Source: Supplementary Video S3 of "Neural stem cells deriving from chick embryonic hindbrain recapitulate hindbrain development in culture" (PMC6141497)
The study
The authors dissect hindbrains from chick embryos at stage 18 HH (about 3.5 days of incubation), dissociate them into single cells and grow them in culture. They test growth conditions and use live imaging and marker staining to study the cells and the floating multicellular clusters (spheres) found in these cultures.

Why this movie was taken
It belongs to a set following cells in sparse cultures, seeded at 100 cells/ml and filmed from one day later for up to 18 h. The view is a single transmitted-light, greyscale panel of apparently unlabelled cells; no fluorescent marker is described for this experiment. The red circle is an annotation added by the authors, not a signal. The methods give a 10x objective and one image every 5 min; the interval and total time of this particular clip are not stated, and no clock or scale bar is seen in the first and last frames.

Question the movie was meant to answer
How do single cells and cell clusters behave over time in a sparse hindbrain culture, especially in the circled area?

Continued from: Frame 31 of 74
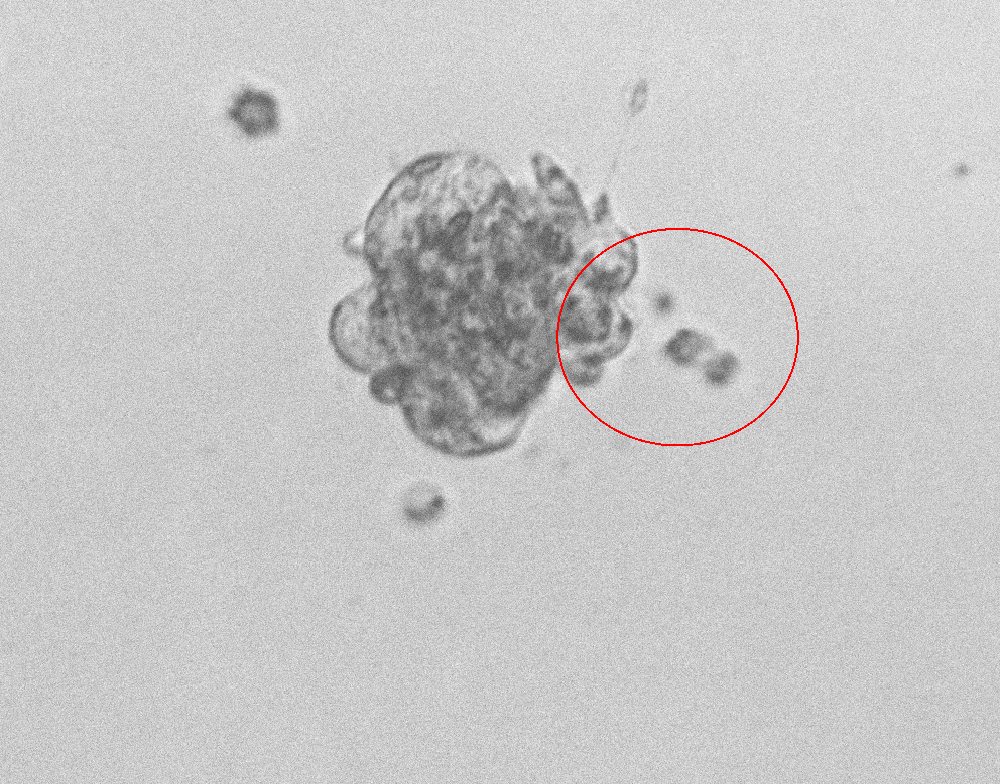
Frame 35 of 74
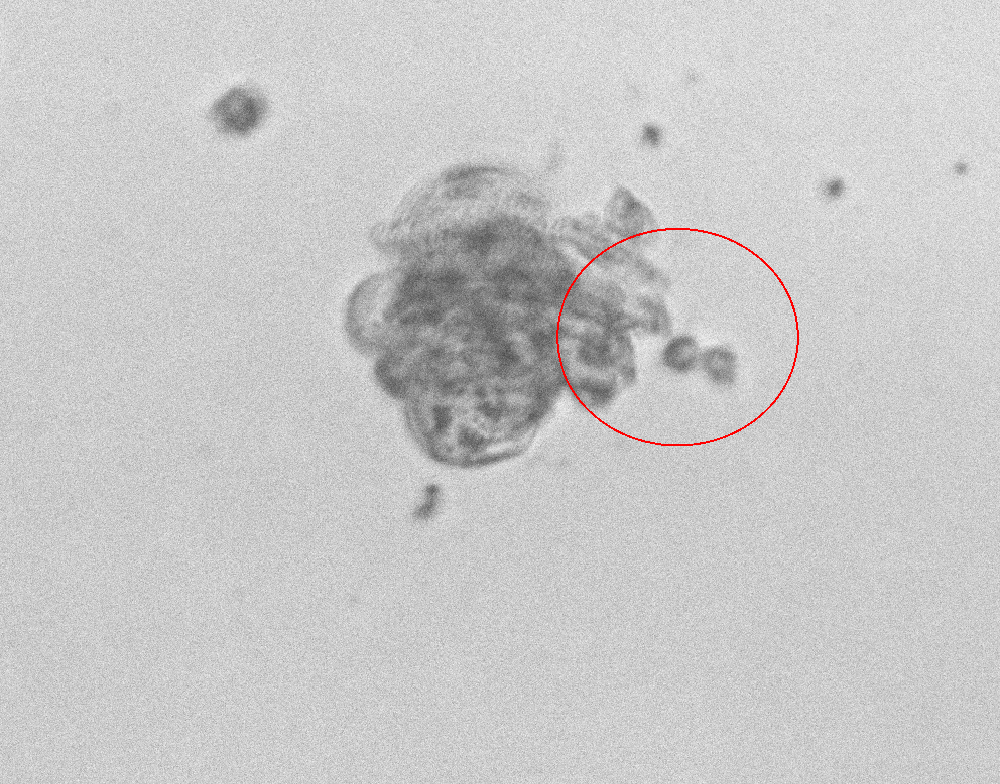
The cluster rocks and tilts in place rather than continuing one steady turn, and its pointed upper lobe swings toward the circle. It then shifts toward the pair, with streaking across its body suggesting it moved during the exposure. A smeared lobe almost reaches the nearer cell, but contact is uncertain. The two small cells stay side by side without being pulled in, and the nearer one looks rounder, probably because it turned or came into focus.

The small body between cluster and pair keeps drifting up and out of the circle while the cluster rocks back and forth. It is therefore loose and carried by local flow rather than pushed. The fine strand and its elongated body are no longer seen, so the tether may have broken or left focus.

The uncaptured cell below loses its pale, rounded part within one interval and remains a small, dark, two-part remnant, about a third smaller. Because the pale part had been fading slowly beside a dark crescent before it vanished, a swollen, dying cell that ruptured or collapsed explains this better than reorientation. Its failure to join may thus reflect poor viability as much as weak adhesion.

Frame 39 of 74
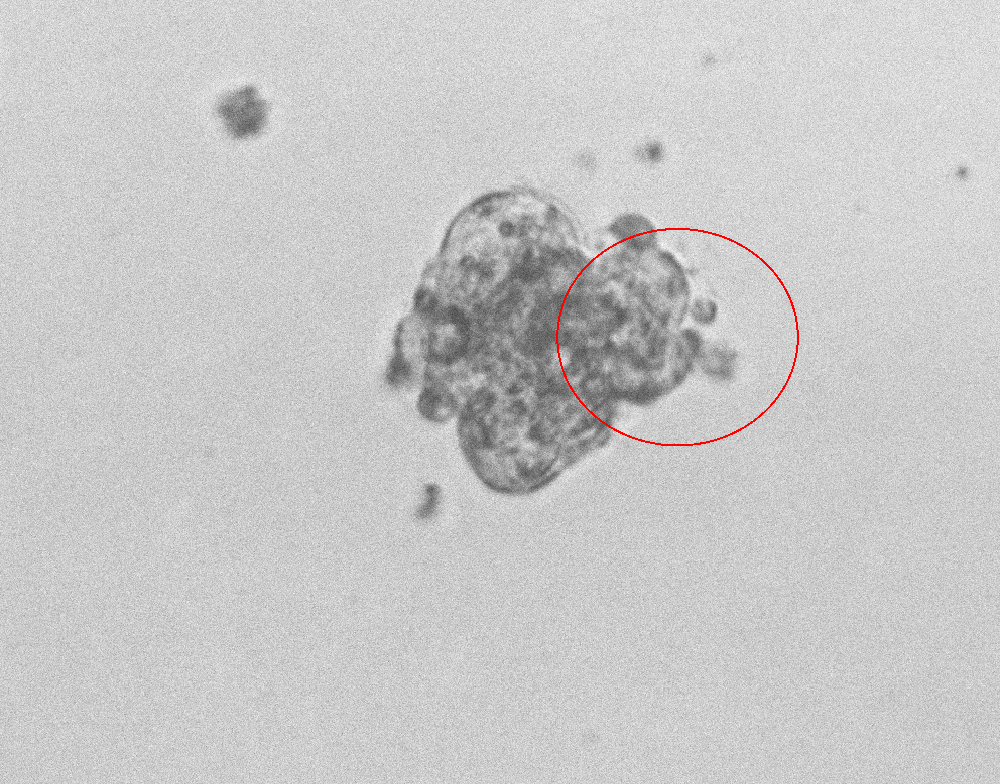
The cluster reaches the circled pair by drifting as a whole body, mostly late in the interval, while the two small cells barely move. It meets the nearer cell, which now lies against or over the cluster's edge; the other stays just outside, blurred and so probably at a different depth. This is the closest approach so far. As in the earlier encounter that failed, contact or overlap is not yet adhesion, and the test is whether the pair follows the cluster's next move.

The lobes facing the pair turn into a broad, thin-walled lobe with a rounded cell on top. The cluster is probably tilting, since small cells also emerge on its far flank; the lobes may be settling together, but fusion is not shown. Another small round cell moves forward with this lobe, so it is probably loosely attached, though a slight gap now appears. A free body on the pair's far side drifts away quickly while others hardly move, consistent with uneven local flow. The dark remnant below remains uncaptured.

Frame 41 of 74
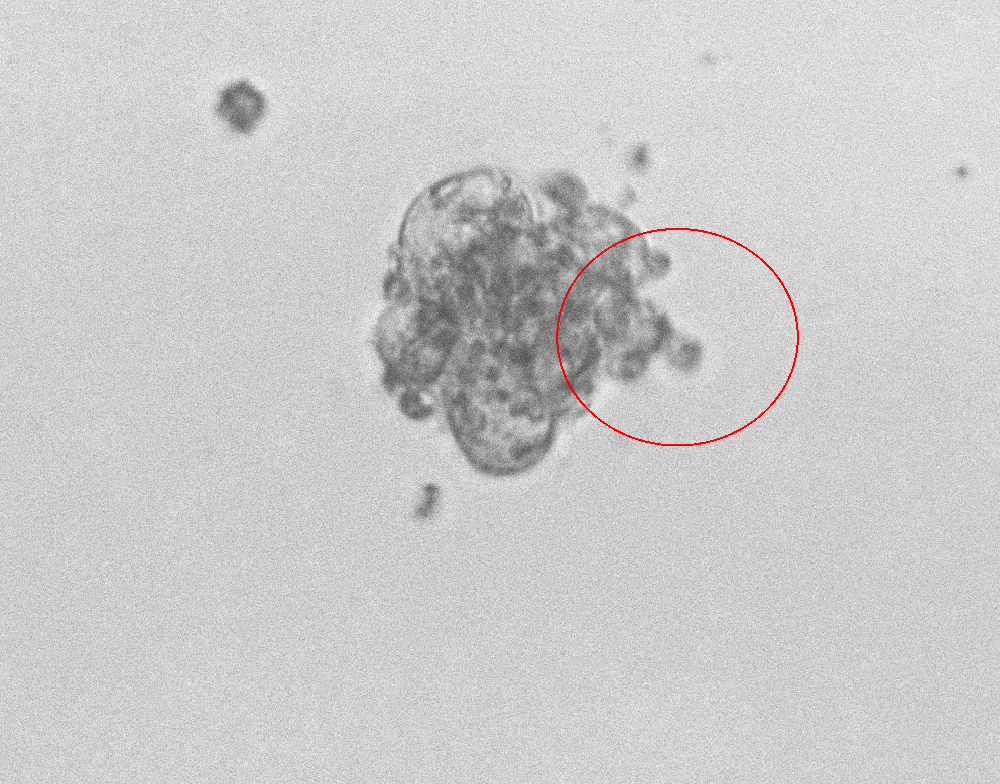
The circled pair now follows the cluster, the first good sign of real capture. As the cluster backs away, the two small cells travel with it in both steps, with the second the larger. The outer cell, nearly fixed since the first encounter, moves by almost a cell diameter while touching its partner, which stays against a lobe. The dark remnant below does not move at all, so the view itself has not shifted, but it looks stuck to the dish and cannot report flow. A free body above the cluster is more telling: it drifts the same way in the first step but back in the second, when the pair moves most. Flow alone is therefore a poor explanation. Cadherin bonds or sticky matrix probably let the nearer cell tow the outer one. The outer cell also sharpens, perhaps lifted into the cluster's plane. Local flow remains possible, and the bond has been tested only briefly.

The cluster also turns, its side facing the circle rising. The small round cell beside that lobe travels with it and closes its gap, supporting attachment. The broad lobe resolves into separate lobes, so I should correct the hint that they were settling together: they probably only overlapped.

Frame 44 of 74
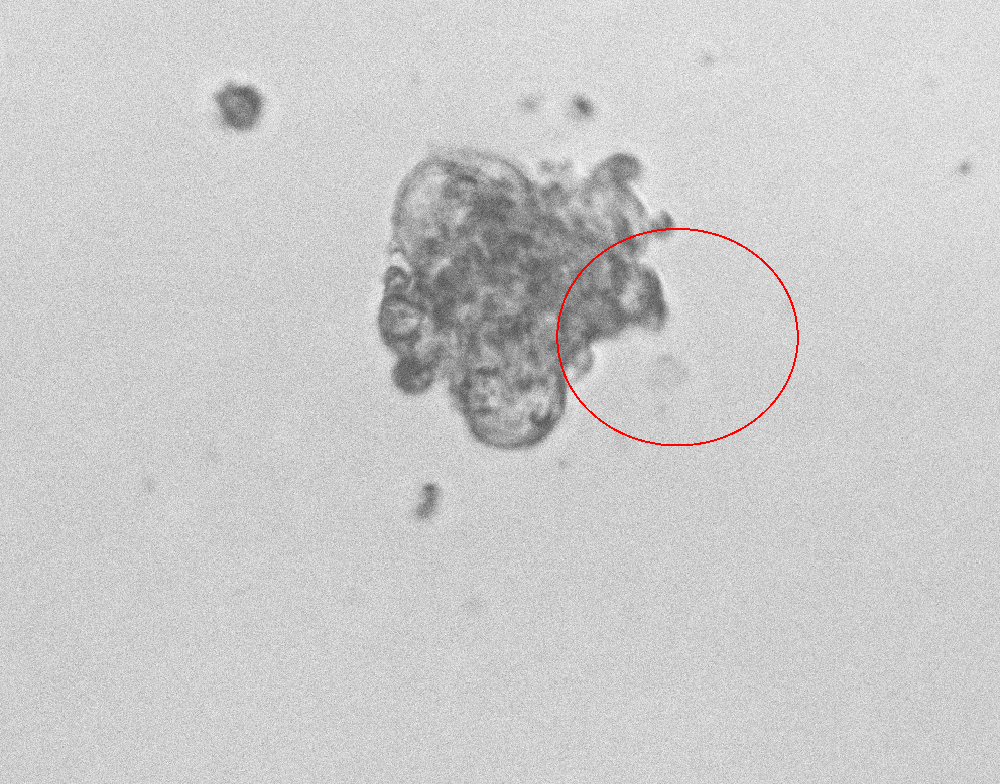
The cluster now appears to take in the circled pair, the strongest sign of recruitment so far. The outer cell first blurs while holding its place beside its partner. One step later, it is no longer separate, and a darker rounded body sits against the lobe. This body then rises with the lobe by nearly a cell diameter and ends as a dark cap on its edge. Cell-cell adhesion probably drew the outer cell in, or turned the pair so the cells overlap. Engulfment or true integration is not shown. A very faint round shape also comes into view below and shifts upward with the cluster. It first appears while the outer cell is still visible more than a cell diameter away, so it is probably a separate, out-of-focus body rather than the outer cell dropped out of focus.

The cluster turns as its side facing the circle rises, and shifts upward mainly in the last step. A free body above moves upward too, so flow may contribute; the dark remnant stays fixed, but it looks stuck to the dish. The small round cell beside the upper lobe briefly separates, then rises with it, suggesting a loose tether.

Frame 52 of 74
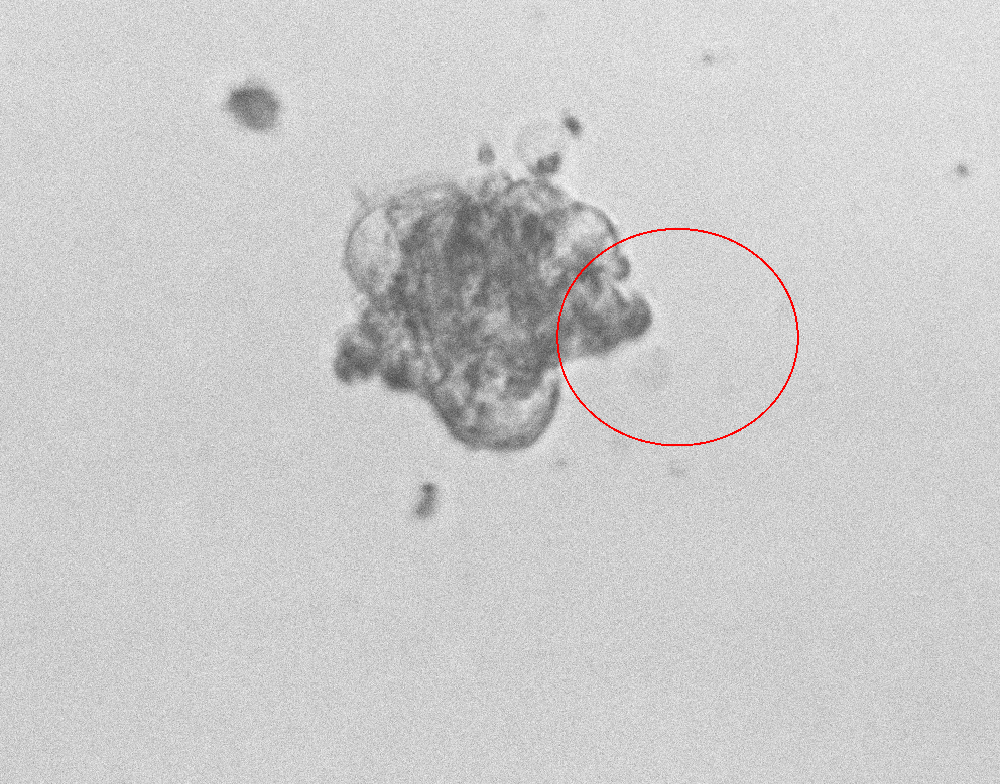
The cluster keeps hold of the dark body gained on its flank. That body first sinks with its lobe by about half a cell diameter, then stays at the lobe's tip as rounded cells show around it and the cluster tilts, so adhesion now looks firm. The faint round shape below persists in almost the same place while the cluster moves, as expected of a separate, out-of-focus object that has settled. It does not weaken the case for capture, although the dark body's outline cannot show whether it holds one cell or both.

The small round cell beside the upper lobe also sinks and stays at the edge, supporting a tether. The projecting upper lobe narrows, then gives way to a pale sphere with a dark cap that shifts along the top, barely touching the cluster. The two parts move together, so it is probably a swollen cell or small cyst, perhaps detaching; the uncaptured cell below looked much like this, pale with a dark crescent, before it collapsed.

The far upper dome and flank cells swing outward late while the lower lobe hardly moves, which fits tilting. The dark remnant stays fixed and uncaptured.

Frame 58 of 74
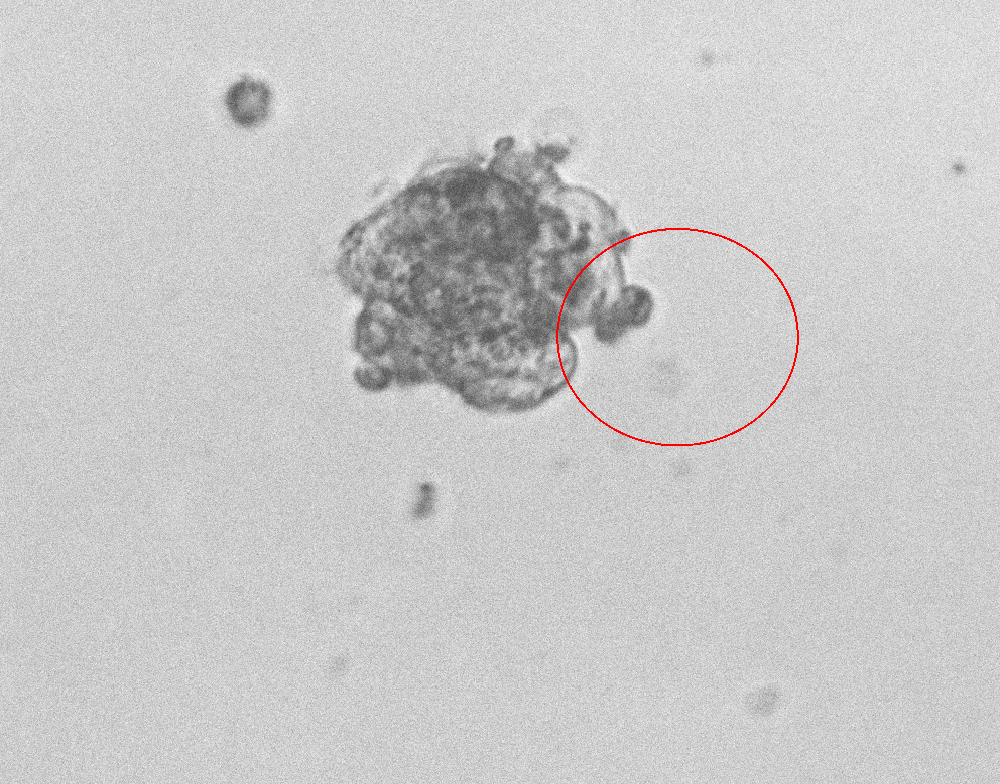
The cluster keeps the cells gained on its flank. The dark body first sinks slightly, then rises. Its outline breaks up into several small bodies, then ends as two rounded cells still touching each other at the edge of the clear dome. This could be the whole captured pair, although identity was lost during the overlap and cluster cells could look the same. The faint round shape below persists as the two cells appear, again as expected of an unrelated object at another depth. The newcomers remain on the surface, probably held by cadherins, without visible integration.

Meanwhile the lower lobe is drawn up, mostly later in the interval, a small clear dome appears beside it, and the far upper dome is overlapped by dense cells. This fits tilting, though compaction could also round the outline. The pale sphere stays near the top but fades, probably out of focus, so detachment is not shown. New free bodies drift in below, consistent with local flow, while the dark remnant stays uncaptured.

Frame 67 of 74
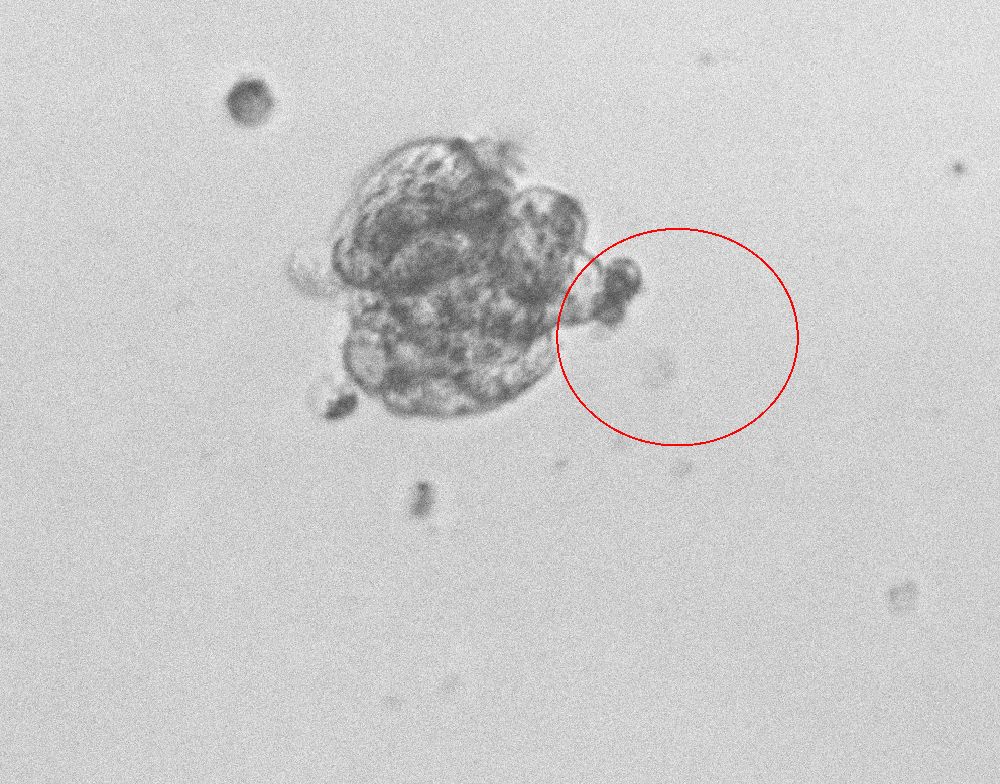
The cluster keeps the two newcomer cells on its surface through another round of rocking and tilting, which strengthens the case for adhesion. The pair is briefly masked by the neighbouring lobe, reappears as two touching round cells, and rises with its flank. By the end the two cells overlap on a small clear dome that joins them to the main mass. They remain at the edge, so capture is supported but integration is not.

The far lower flank sinks as the circled side rises, consistent with a modest turn. A pale body with a dark cap appears beside that flank and moves down with it across a visible gap. It may be a swollen, dying cell or small cyst held by a thin tether, or simply carried by flow.

A broad, thin-walled upper lobe gradually becomes sharp, with a deep cleft below it, probably as the cluster tilts. This separation into lobes weakens my suggestion of compaction; the aggregate still looks like joined cysts rather than one smooth sphere. The dark remnant below remains uncaptured.

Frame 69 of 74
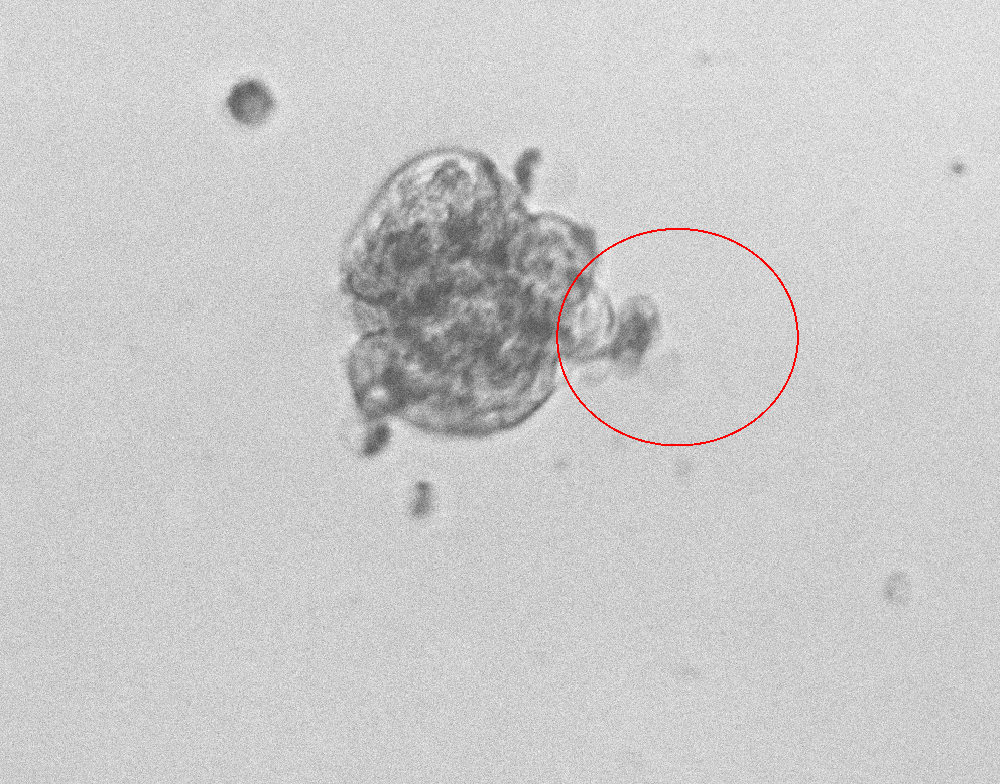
The cluster swings its circled side back down, and the two newcomer cells go with it, so their adhesion survives another change in direction. They sink by about a cell diameter with the small clear dome, appearing midway as two touching round cells before overlapping and blurring again, probably as they tilt out of focus. The dark remnant and the large free cell above stay still, so the view has not shifted; but both now look settled on the dish, so they cannot exclude flow. The better evidence is that pair and dome keep their contact through every reversal. Cell-cell junctions or sticky matrix probably hold the pair, which still sits on the surface without visible integration.

On the far lower flank, the pale body with the dark cap follows the cluster sideways and down, and its gap largely closes. That favours a tether over simple flow, though overlap remains possible. Near the upper cleft, a small elongated dark body comes into focus, projecting from the edge; it probably turned into view rather than grew. The broad lobes keep their order while their surfaces change, as expected if the cluster tilts as one cohesive body.

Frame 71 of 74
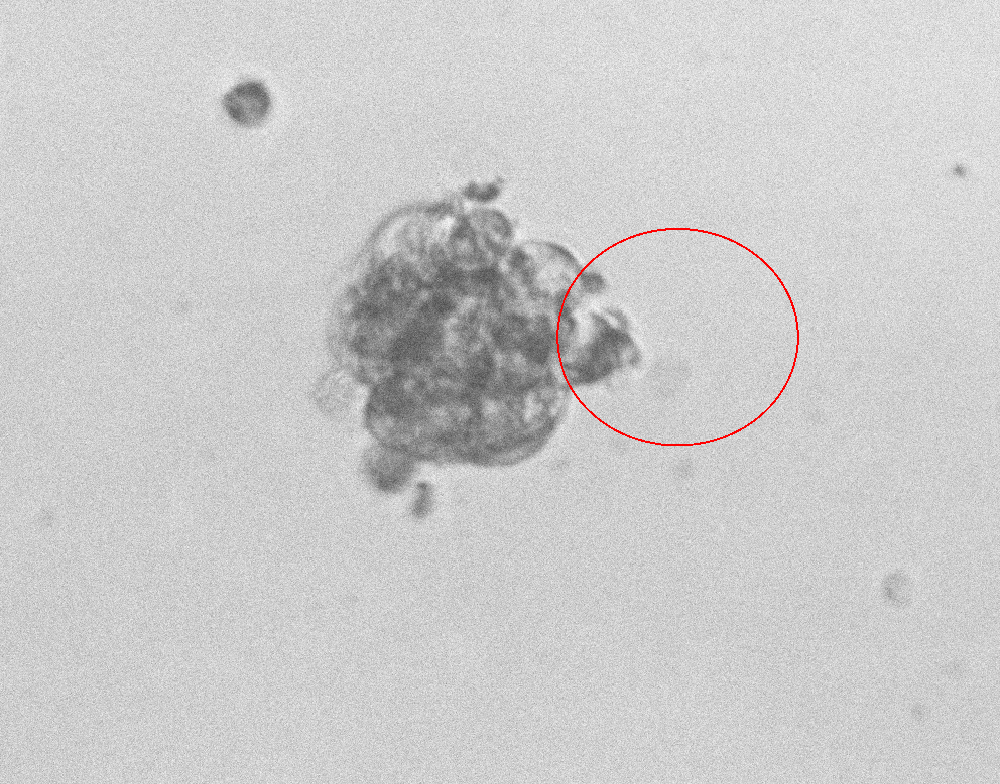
The cluster sinks as a whole, faster in the second step, and also turns and tilts. Its far flank drops more than the circled side, while the broad upper lobe foreshortens and a rounded lobe appears beside the cleft. The dark remnant and large free cell do not move, so this is real movement of the cluster; both look settled on the dish, so flow around the suspended cluster could still drive it.

The newcomer cells stay attached through this shift. They move inward over the clear dome, mostly in the second step, and end as one dark, pointed mass. The tilt probably makes the cells overlap; tighter adhesion could look similar, and integration is still not shown.

The elongated body near the cleft swings round the top with the upper lobe, so it is probably tethered. On the far lower flank, the pale body with the dark cap also follows the cluster, ending rounder, blurred and touching or overlapping its edge. A faint, granular body emerges on the far flank and sinks with it; it may be a swollen cell or small cyst. The dark remnant remains uncaptured, although the cluster has come close.

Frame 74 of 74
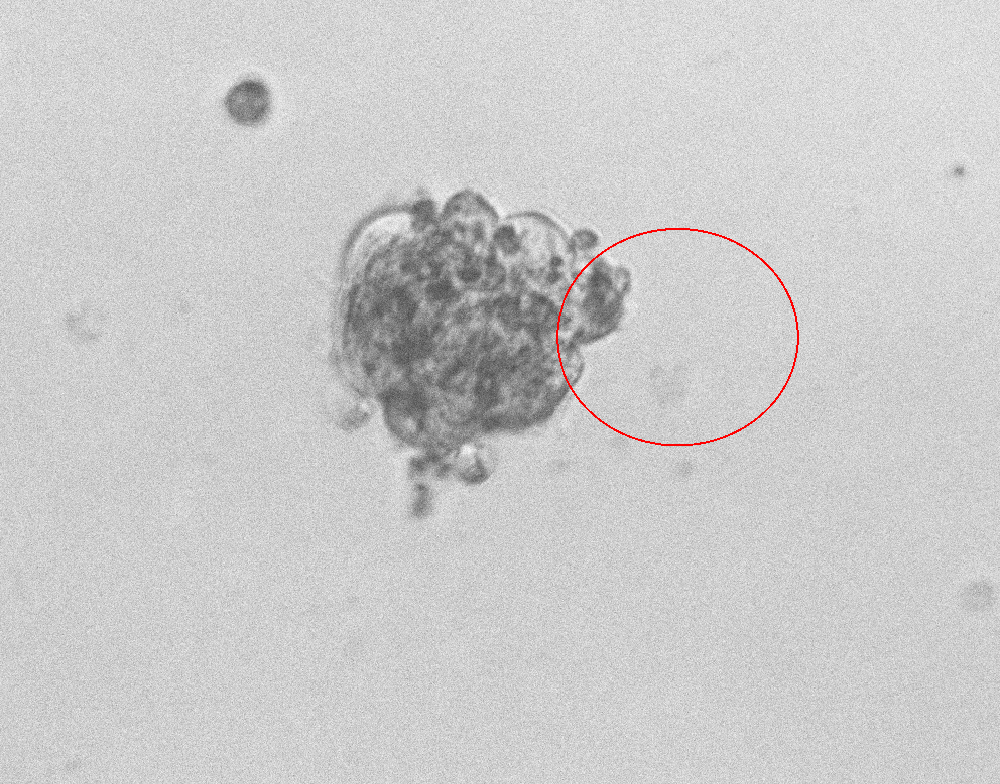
The cluster ends the movie still holding its newcomers. Their side rises, dips, then rises again, and the dark mass follows each reversal. That supports adhesion, probably through cadherins or sticky matrix. The mass briefly opens into several rounded bodies, then lies as a compact lobe against the flank; tilting could explain this as well as tighter binding.

The pale body with the dark cap travels along the lower edge toward the circled side, consistent with a tether to the turning cluster. On its way it overlaps or touches the dark remnant for two frames, then moves on and leaves it in place. This is another contact without capture, as expected if the remnant is dead and stuck to the dish. Small dark bodies end between cluster and remnant. I should correct one reading: the "elongated body" at the top is probably the cap of another pale sphere, which fades from view. The far upper dome shows a clear space beneath a thin wall, again fitting a cyst.

Overall, even this sparse culture allows a cluster to gain neighbours by chance contact and adhesion, so its cells need not share one founder. Lasting integration and division remain unproven.

